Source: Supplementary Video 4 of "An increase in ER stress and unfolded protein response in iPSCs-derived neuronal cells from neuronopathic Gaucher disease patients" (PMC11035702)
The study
The authors differentiate human iPSCs from a healthy volunteer (Control) and two type-3 Gaucher disease patients (GD3-1 and GD3-2, homozygous GBA1 L444P) into cultures of neuronal cells, which also contain glia, and compare them, including how their endoplasmic reticulum (ER) handles calcium.

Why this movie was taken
It is one of six calcium recordings. Cells are loaded with the calcium dye Fluo-8 (shown in grey, brighter when cytosolic calcium rises) and 10 mM caffeine, a ryanodine receptor agonist, is added during recording. In some recordings cells were first kept for 30 min in 40 µM cyclopiazonic acid (CPA), a SERCA inhibitor used to deplete ER calcium. The video has no individual caption; from file order it is probably a CPA-pretreated culture, but the cell line (Control or GD3-1) is unsure. Single field, confocal, recorded at 2 Hz (332 frames, about 166 s if none were skipped). Time of caffeine addition and scale are not given.

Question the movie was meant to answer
Does Fluo-8 brightness change in the cells during the recording in which caffeine is added, and if so when and in which cells?

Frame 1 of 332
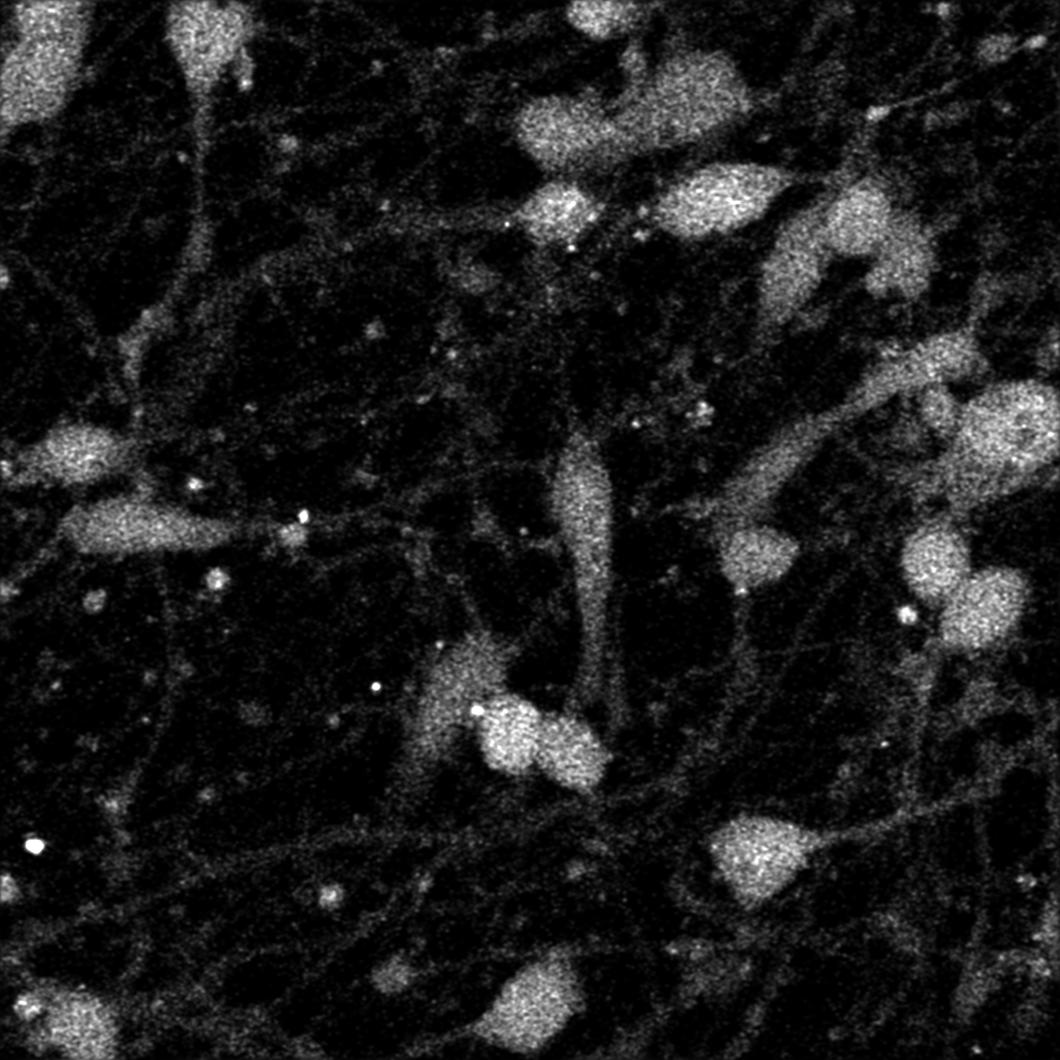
This is a mixed human neuronal culture at what looks like rest, before any caffeine response can be judged. Rounded and teardrop-shaped somata, several extending a single thin process, are probably neurons. The longer, dimmer spindle cells could be glia, progenitors or immature neurons, and shape alone cannot settle which. Fine neurites form a faint mesh between them.

In such cells, SERCA pumps load calcium into the ER, and ryanodine and IP3 receptors release it. Caffeine makes ryanodine receptors open at resting cytosolic calcium, so a filled store should give a quick rise in Fluo-8 signal. If this culture was pretreated with CPA, SERCA has been blocked while the ER leaked, so caffeine should find little to release. Other work has reported exaggerated ryanodine-receptor release in Gaucher models, which makes store content worth testing here.

Fluo-8 fills the somata fairly evenly and reaches into the processes, and no cell stands out as flaring. The compact somata are brighter than the spindle cells, but this single-wavelength dye also reports loading, cell thickness and focus, so the difference need not mean higher calcium. The small intense spots are probably debris or trapped dye. Each cell's present brightness is therefore its own baseline.

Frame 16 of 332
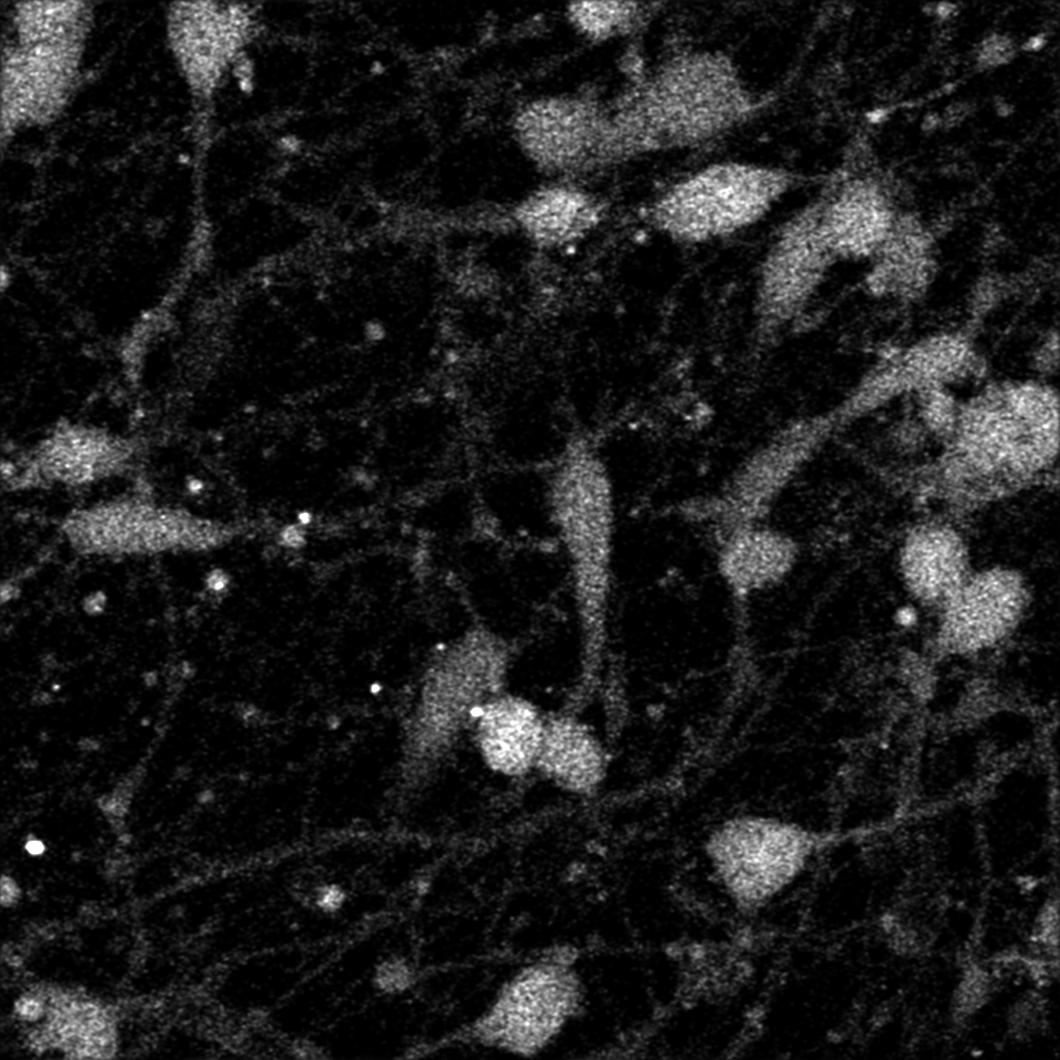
The cells hold their cytosolic calcium steady over the first 5 s, and then the whole culture is jolted, probably as caffeine solution enters the dish. Between about 5 and 8 s the field shifts slightly, and Fluo-8 flickers up by only 3 to 10% in many cells at once. The flicker comes with the displacement and lasts under 4 s, so it is a focus change rather than calcium release. A similar jolt falls 5 to 14 s into each of the study's five other recordings, which makes fluid addition the likeliest cause, although the recording carries no mark of it.

Before the jolt no cell flares or passes a wave to a neighbour. Calcium entering the cytosol is therefore probably matched by removal through plasma-membrane pumps and exchangers, with SERCA contributing if it is not blocked. If CPA was given, this flat level would fit cells whose ER leak had largely run its course during pretreatment, though untreated resting cells would look the same.

No large spontaneous transients appear in the likely neurons; single spikes could be missed at 2 Hz in this noise. Only the first few seconds can be taken safely as baseline. What follows is probably the test of how much calcium caffeine can release.

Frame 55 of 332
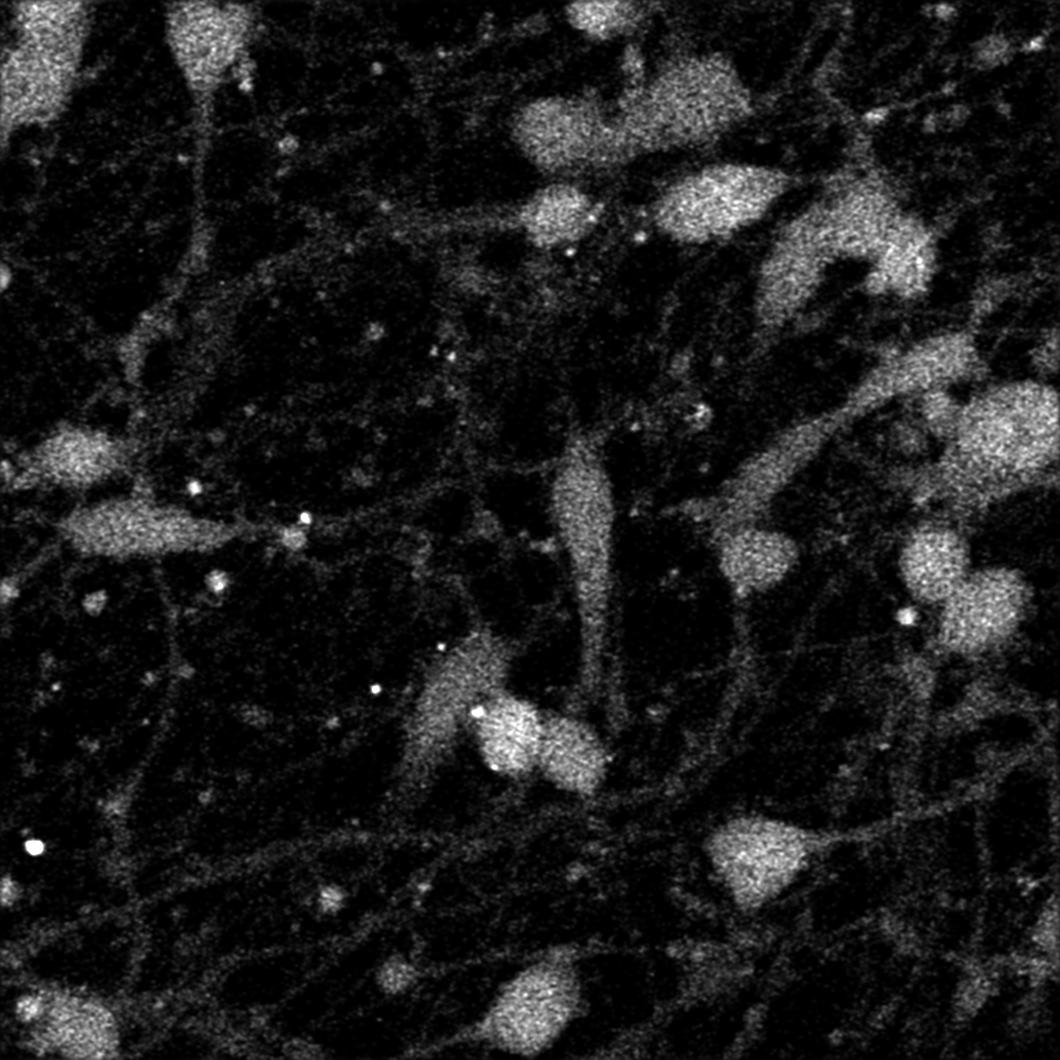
The rounded soma at the end of the arch's shorter limb has suddenly raised its cytosolic calcium, and its process rises with it. Its Fluo-8 signal is flat until about 25 s, then climbs by roughly half within 2 to 3 s. The thin process leaving the top of the arch brightens along its visible length by about as much and at least as early, so it probably belongs to this soma and passes beside the apex. The apex soma and the longer limb stay at baseline, which marks them as separate cells.

A fast rise shared by soma and process fits a neuron that depolarises and lets calcium in through voltage-gated channels along its membrane. Ryanodine-receptor release throughout the cell could look the same. Thin processes have much membrane for little volume, so entry would show there early.

The rise begins about 18 s after the jolt that probably marks caffeine addition. In the two companion recordings where most cells respond, cells start 1 to 19 s after their jolt, so a late caffeine response is possible here. Spontaneous firing is equally possible, and calcium entry would work even with an emptied ER. The remaining somata and spindle cells hold their baseline, so no store release is shared across the culture.

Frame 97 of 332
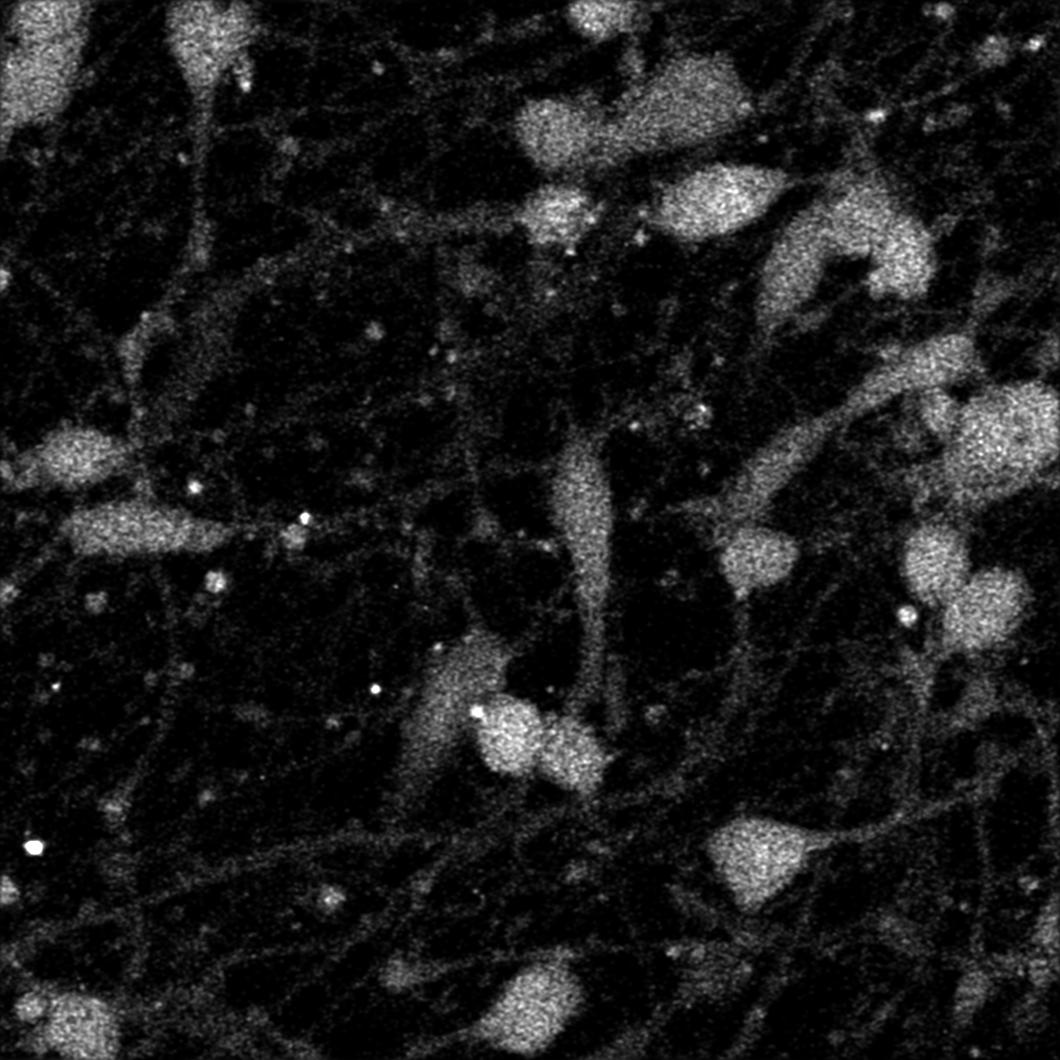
The soma at the end of the arch's shorter limb peaks and begins a slow calcium recovery alone. Its Fluo-8 signal reaches about 90% above its start at 34 to 38 s and is still about 50 to 60% above it at 48 s, without the body moving. Its process tracks it, peaking near 65% around 30 to 34 s and falling faster, to about 25 to 30% by 48 s. The apex soma and the longer limb do not follow.

A climb of about 10 s followed by a longer decline is too slow for a single action potential. A spike train, sustained entry or slow release could each produce it. The faster fall in the process fits its high ratio of membrane to volume, which lets pumps and exchangers empty it sooner. If SERCA is blocked, plasma-membrane pumps, sodium-calcium exchange and mitochondria would do the clearing.

The neighbours hold their baselines. If caffeine is already in the bath, almost every other cell has failed to release calcium in some 40 s, which would fit emptied stores. This one cell shows that the dye can report a rise here.

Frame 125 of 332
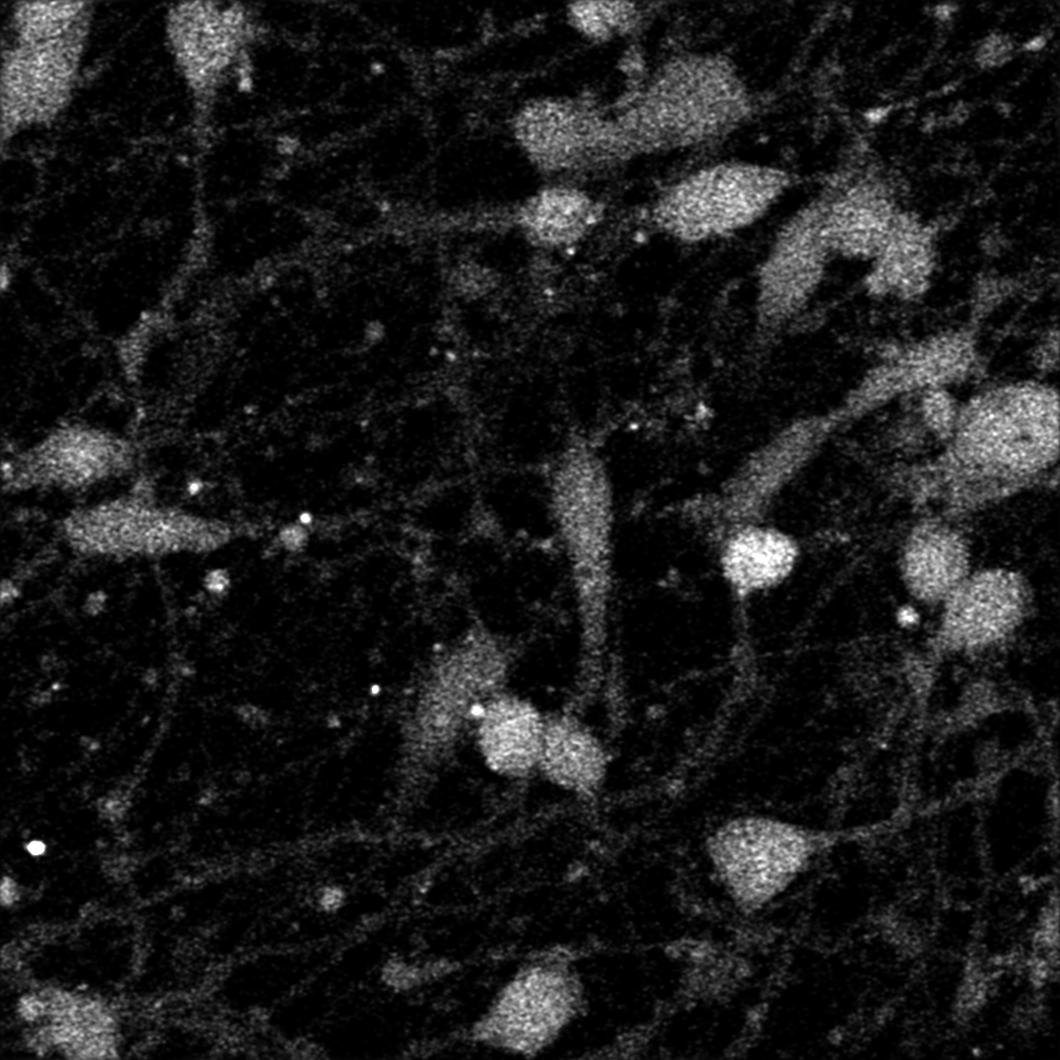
A second small soma, the rounded probable neuron just below the long spindle cell, is now raising its cytosolic calcium. Its rise began as a creep of about 10% by 48 s, then steepened, and Fluo-8 stands about 60 to 70% above its starting level at 62 s. The soma keeps its outline and position, and its neighbours do not brighten with it, so a focus shift is unlikely. The fine process leaving it shows no rise above noise, so the increase looks mainly somatic.

A climb over some 15 s suggests accumulation, with influx or ER release outpacing removal, rather than one spike. Repeated firing, sustained channel opening or slow IP3-driven release could each do this; after CPA, blocked SERCA would slow removal further.

The spindle cell touching it stays flat. The arch soma is still clearing its own load, falling from about 50% to 30% above its start, so the two elevations overlap while their onsets lie some 20 s apart. Separate triggers are likely. This soma's steep rise starts about 40 s after the jolt that probably marks caffeine addition, which is late for direct release though not impossible. No culture-wide release is visible.

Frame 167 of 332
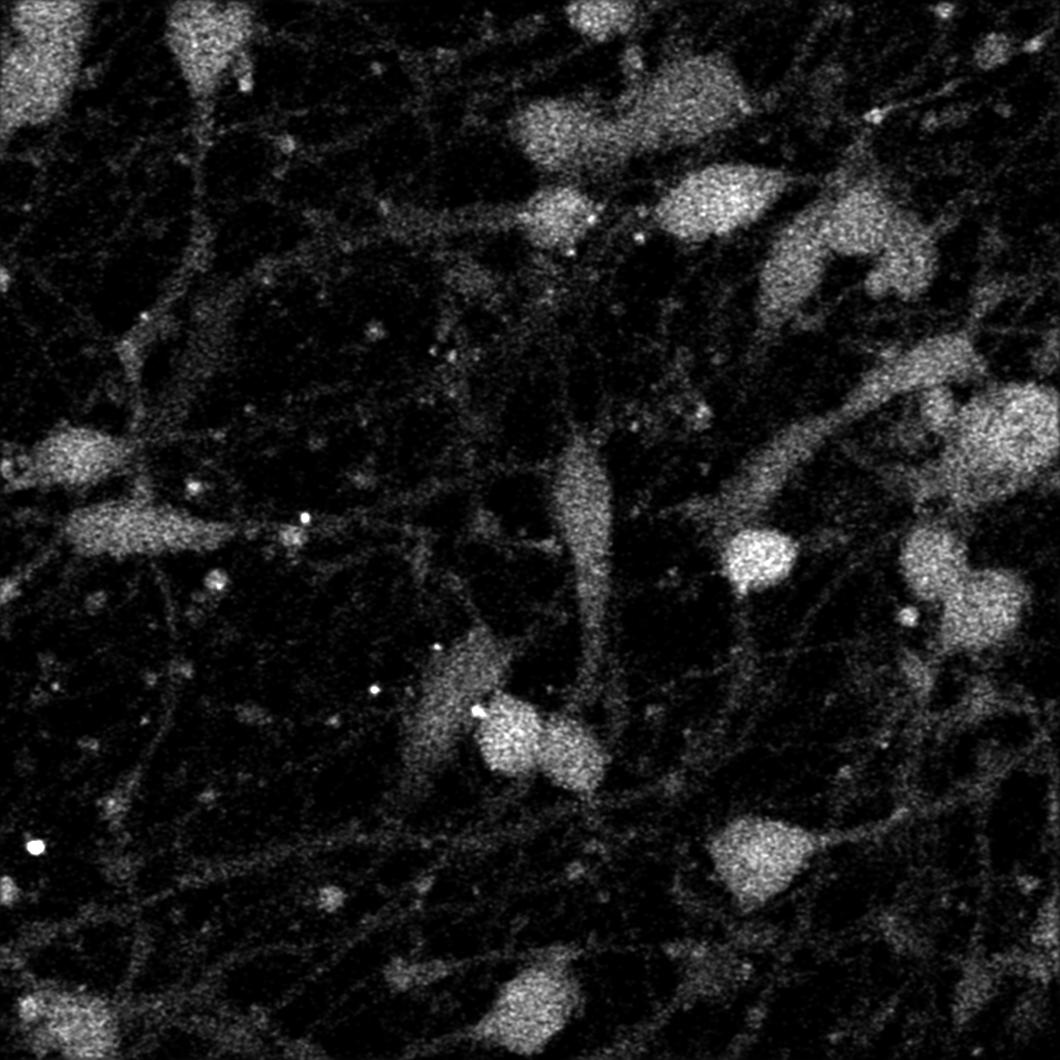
The small soma below the long spindle cell reaches its calcium peak and then holds most of it. Its Fluo-8 signal tops out about 70% above its start at 65 to 70 s and has eased only to about 65% by 83 s, with no change in outline. Calcium supply is therefore nearly matched by removal. Persistent entry through open channels, continued firing or store-operated entry could sustain this. The last would fit a CPA-emptied ER but is untested here, and a stressed cell that clears calcium poorly is another possibility. A one-off release from the ER would decay sooner if pumps and exchangers were working well.

The arch soma behaves differently: it continues its decline, from about 30% to nearly 20% above its start, with no second transient. The touching spindle cell stays flat. The bright lens-shaped soma beside the arch gains about 4 to 5% between roughly 60 and 75 s, which is too small to separate a weak calcium rise from a slight focus change.

The large rise thus remains private to one cell, and there is still no shared response of the kind filled stores should give to caffeine.

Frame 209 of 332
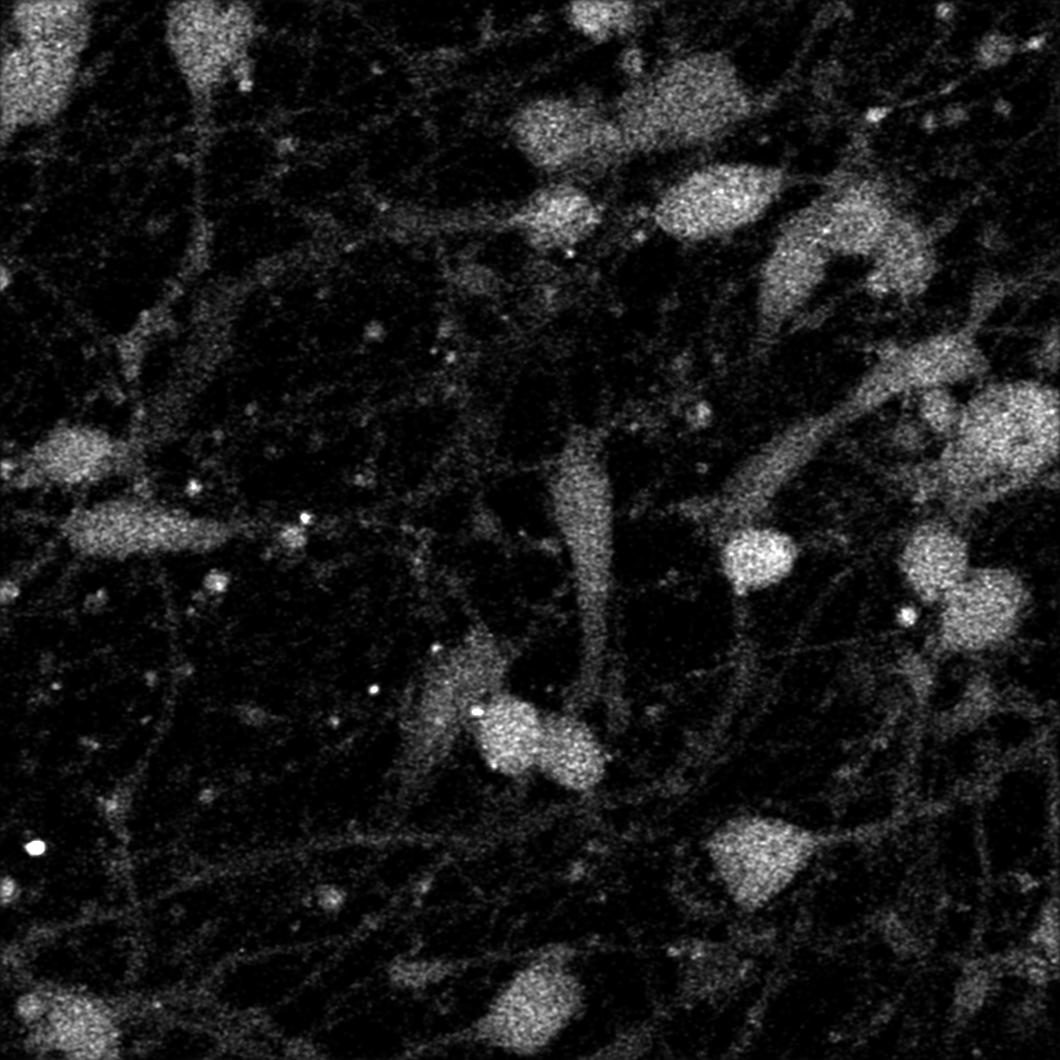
The small soma below the long spindle cell is now slowly clearing its raised cytosolic calcium. Its Fluo-8 signal drifts from about 65% to 56% above its start between 83 and 104 s. The elevation is a long transient rather than a lasting new balance. The other cells lose only the few percent expected from general dimming, so bleaching or a focus shift does not explain it.

Removal now slightly outpaces supply, probably because entry or firing is waning while plasma-membrane pumps and exchangers keep working. Decay this slow would fit blocked SERCA, but lingering influx or a stressed cell would look similar.

The arch soma interrupts its decline with a faint bump of about 4% near 86 to 91 s, then falls to about 10% above its start. This could be a brief return of entry or firing, though it is close to the noise. The other somata and spindle cells stay within a few percent of baseline. With caffeine probably in the bath since the early jolt, the lack of shared release fits emptied stores or few functional ryanodine receptors.

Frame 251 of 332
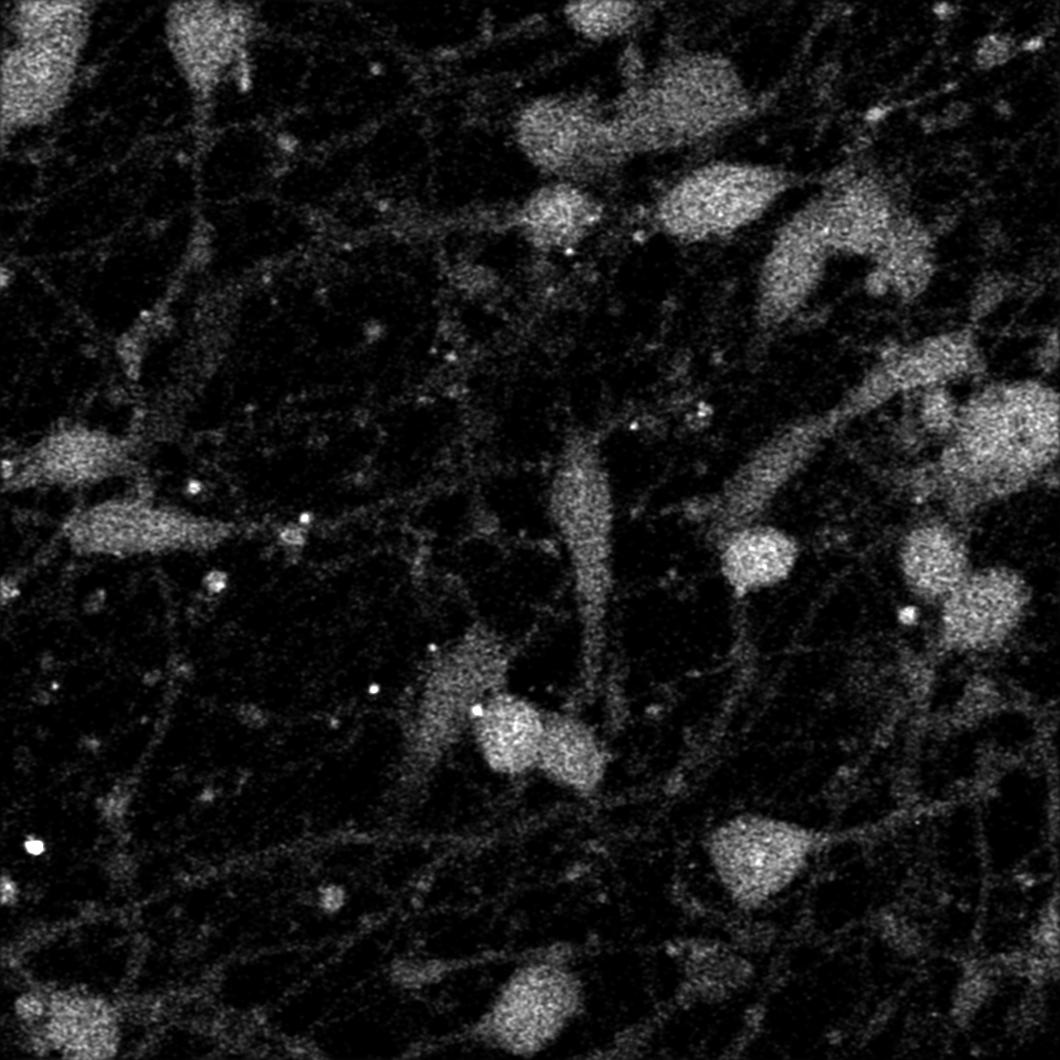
The small soma below the long spindle cell keeps clearing calcium very slowly, and no other cell starts a clear transient between about 104 and 125 s. Its Fluo-8 signal falls steadily from about 56% to 46% above its start, more than 50 s after its peak. Removal only just exceeds a persistent inflow; blocked SERCA or poor clearance in a stressed cell could each explain this.

The arch soma and its process now come within about 10% of their starting level, some 80 s after that cell's peak. Its recovery was therefore also slow, with the load halved in under 20 s and a long tail after that. Such a tail would fit mitochondria handing calcium back to the cytosol, or a residual inflow. The touching spindle cell and the clustered somata hold their baselines.

Caffeine has probably been present for about 115 s if the early jolt marks its addition. The absence of shared release supports ER stores emptied by CPA. Sparse ryanodine receptors would look the same, and this movie alone cannot separate the two.

